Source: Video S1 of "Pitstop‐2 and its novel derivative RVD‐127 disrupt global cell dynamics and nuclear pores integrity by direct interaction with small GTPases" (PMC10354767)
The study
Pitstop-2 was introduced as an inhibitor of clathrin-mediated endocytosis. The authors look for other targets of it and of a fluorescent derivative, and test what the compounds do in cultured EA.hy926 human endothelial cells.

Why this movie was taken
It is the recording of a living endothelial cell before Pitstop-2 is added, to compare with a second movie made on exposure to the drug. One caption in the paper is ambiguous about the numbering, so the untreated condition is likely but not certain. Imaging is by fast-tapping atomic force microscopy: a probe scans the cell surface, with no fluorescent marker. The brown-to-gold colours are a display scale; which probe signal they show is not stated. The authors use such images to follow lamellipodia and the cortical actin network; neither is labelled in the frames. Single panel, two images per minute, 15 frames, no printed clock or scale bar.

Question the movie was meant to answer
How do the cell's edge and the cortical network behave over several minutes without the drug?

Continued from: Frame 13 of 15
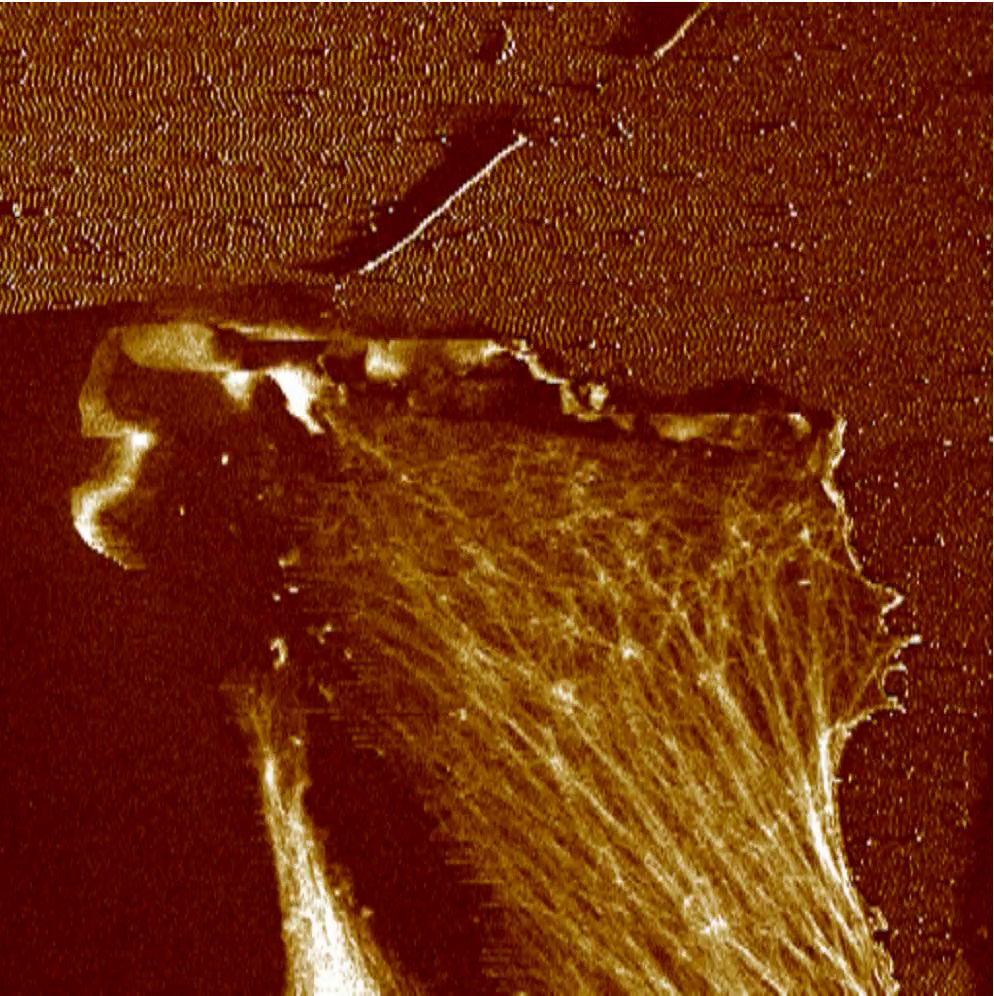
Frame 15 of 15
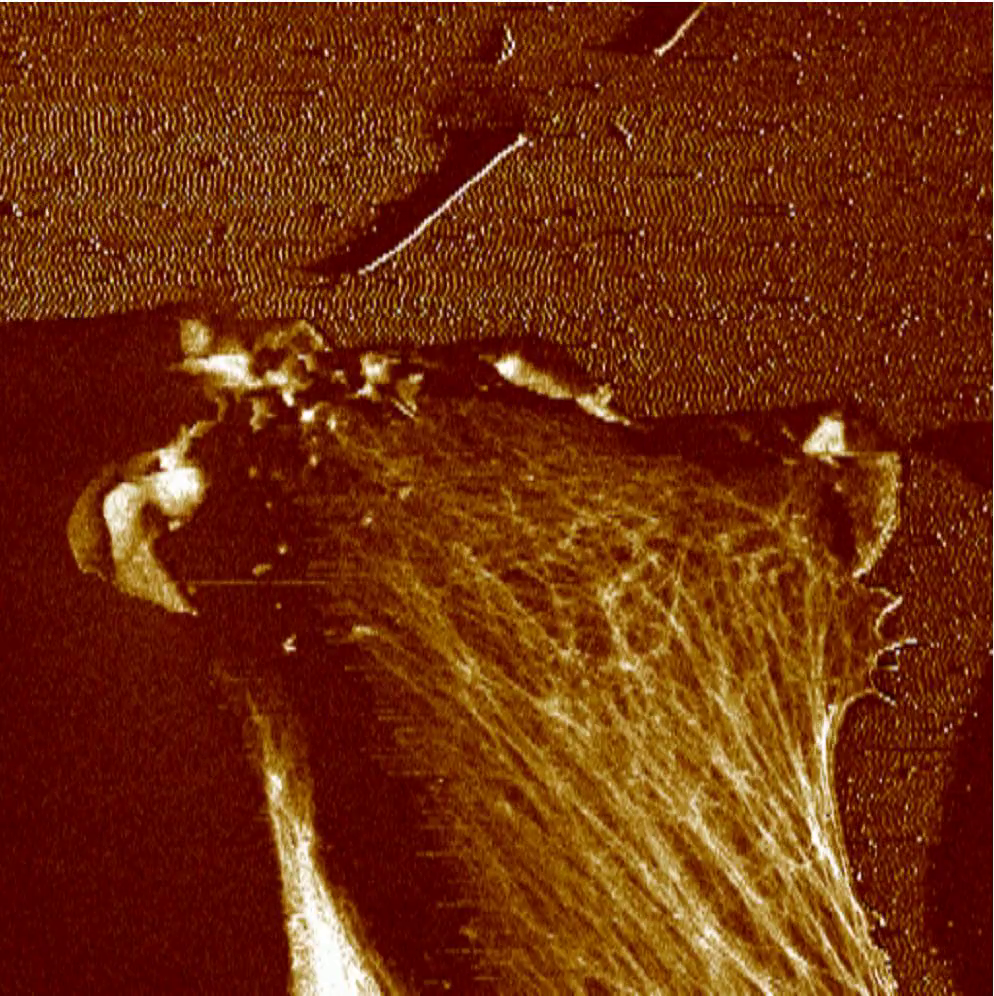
The cell keeps cycling its edge, collapsing folds at one corner while pushing out fresh membrane at both. On the strand-side flank, the S-shaped fold thickens and moves inward, then becomes a crescent with a rounded knob. A thin sheet spreads outside it, regaining about the earlier outer limit, which fits new actin assembly ahead of rearward-collapsing ruffles. The corner sheet crumples into fragments.

At the opposite corner, a fan-shaped sheet appears within half a minute, although its straight forward boundary follows a scan line, so its full outline is uncertain. Just behind it, the margin retreats between tips that stay put, leaving short fibres, stronger evidence for discrete adhesions resisting tension.

The central mesh slides rearward again, about 1.5% of the field's height in this minute, and some of its filaments draw into loops around darker spaces. In other migrating cells, actin arcs flow toward the cell centre and fuse into thicker bundles (PMC4714978); a similar myosin-driven process is possible here, but the openings are not clearly larger than in earlier minutes. The bundles persist. Over about seven minutes, this probably untreated cell remodels its edge vigorously with little lasting advance, a baseline the drug movie must be judged against.

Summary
A spread endothelial cell probably extends its edge by assembling branched actin, while adhesions and a myosin-tensioned cortex decide whether new membrane stays. Here most of it did not. At the start, raised lobes stood at both front corners; by 1 min the strand-side corner had pushed out to a strand on the substrate. Much of the front advanced by 2 min, but by 3 min that corner had withdrawn and the opposite flank was extending. Both flank gains were lost by about 4 min, and the thick opposite ridge had collapsed by 5 min. Between 5 and 7 min, folds built and broke along the strand-side front, a crescent with a thin outer sheet formed on that flank, and a new sheet opened at the other corner. Behind this edge, the long bundles persisted but drew closer together. The central mesh made little steady progress in the first 4 min, then slid rearward as one sheet, by about 4% of the field's height from 4 to 7 min.

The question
The edge cycles fast and locally: ruffles and sheets form, fold rearward and vanish, many within 30 to 60 s, with little net advance in 7 min (frames 1, 3, 7, 11 and 15). Ruffles in other cells also form within a minute (PMC11507850). The cortex is slower and graded: the front mesh changes most, while the deeper mesh and the bundles can be followed from image to image as they move (frames 9 to 15). The movie answers the question partly. Edge behaviour is clear, except on the strand-side flank, where a probable probe shadow hides the true margin. Cortical gaps are less sure, because mesh disappears and returns along scan lines beside tall folds (frames 3, 7 and 11). The probe signal is unspecified, actin is unlabelled, and this is one cell. The untreated condition is now well supported: the companion drug movie shows the same cell with the strand already broken as it breaks here by about 1.5 min, so this recording came first. There, after its first images, the front changes much less from image to image than here.

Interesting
First, the mesh flows rearward at about 1 to 1.5% of the field's height per minute from 4 min while the strand on the substrate stays still, and filaments draw into loops by 7 min. I am confident of the flow. Myosin pulling is a likely cause, but I am unsure whether the loops mean real coarsening, since the openings are not clearly larger than earlier. Live actin and myosin labels, with and without blebbistatin, would test it.

Second, the flank margin away from the strand hollows between fixed tips, leaving short fibres, while the bundles on both flanks move inward and the cell narrows by several percent between them. Contraction against discrete adhesions probably explains both. I am fairly confident; paxillin imaging correlated with AFM would test it.

Third, a mesh-poor zone between the strand-side bundle and the central mesh opens mostly within the first 2 min and then remains. The cortex may be contracting into separate tension-bearing tracts, but streaks along its border, its place on the shadow side of the mesh, and its partial refilling at the start of the drug movie suggest poor tracking or a reversible change. My confidence is low. Reversing the scan direction, lowering the force and imaging unscanned cells with labelled actin would separate these.

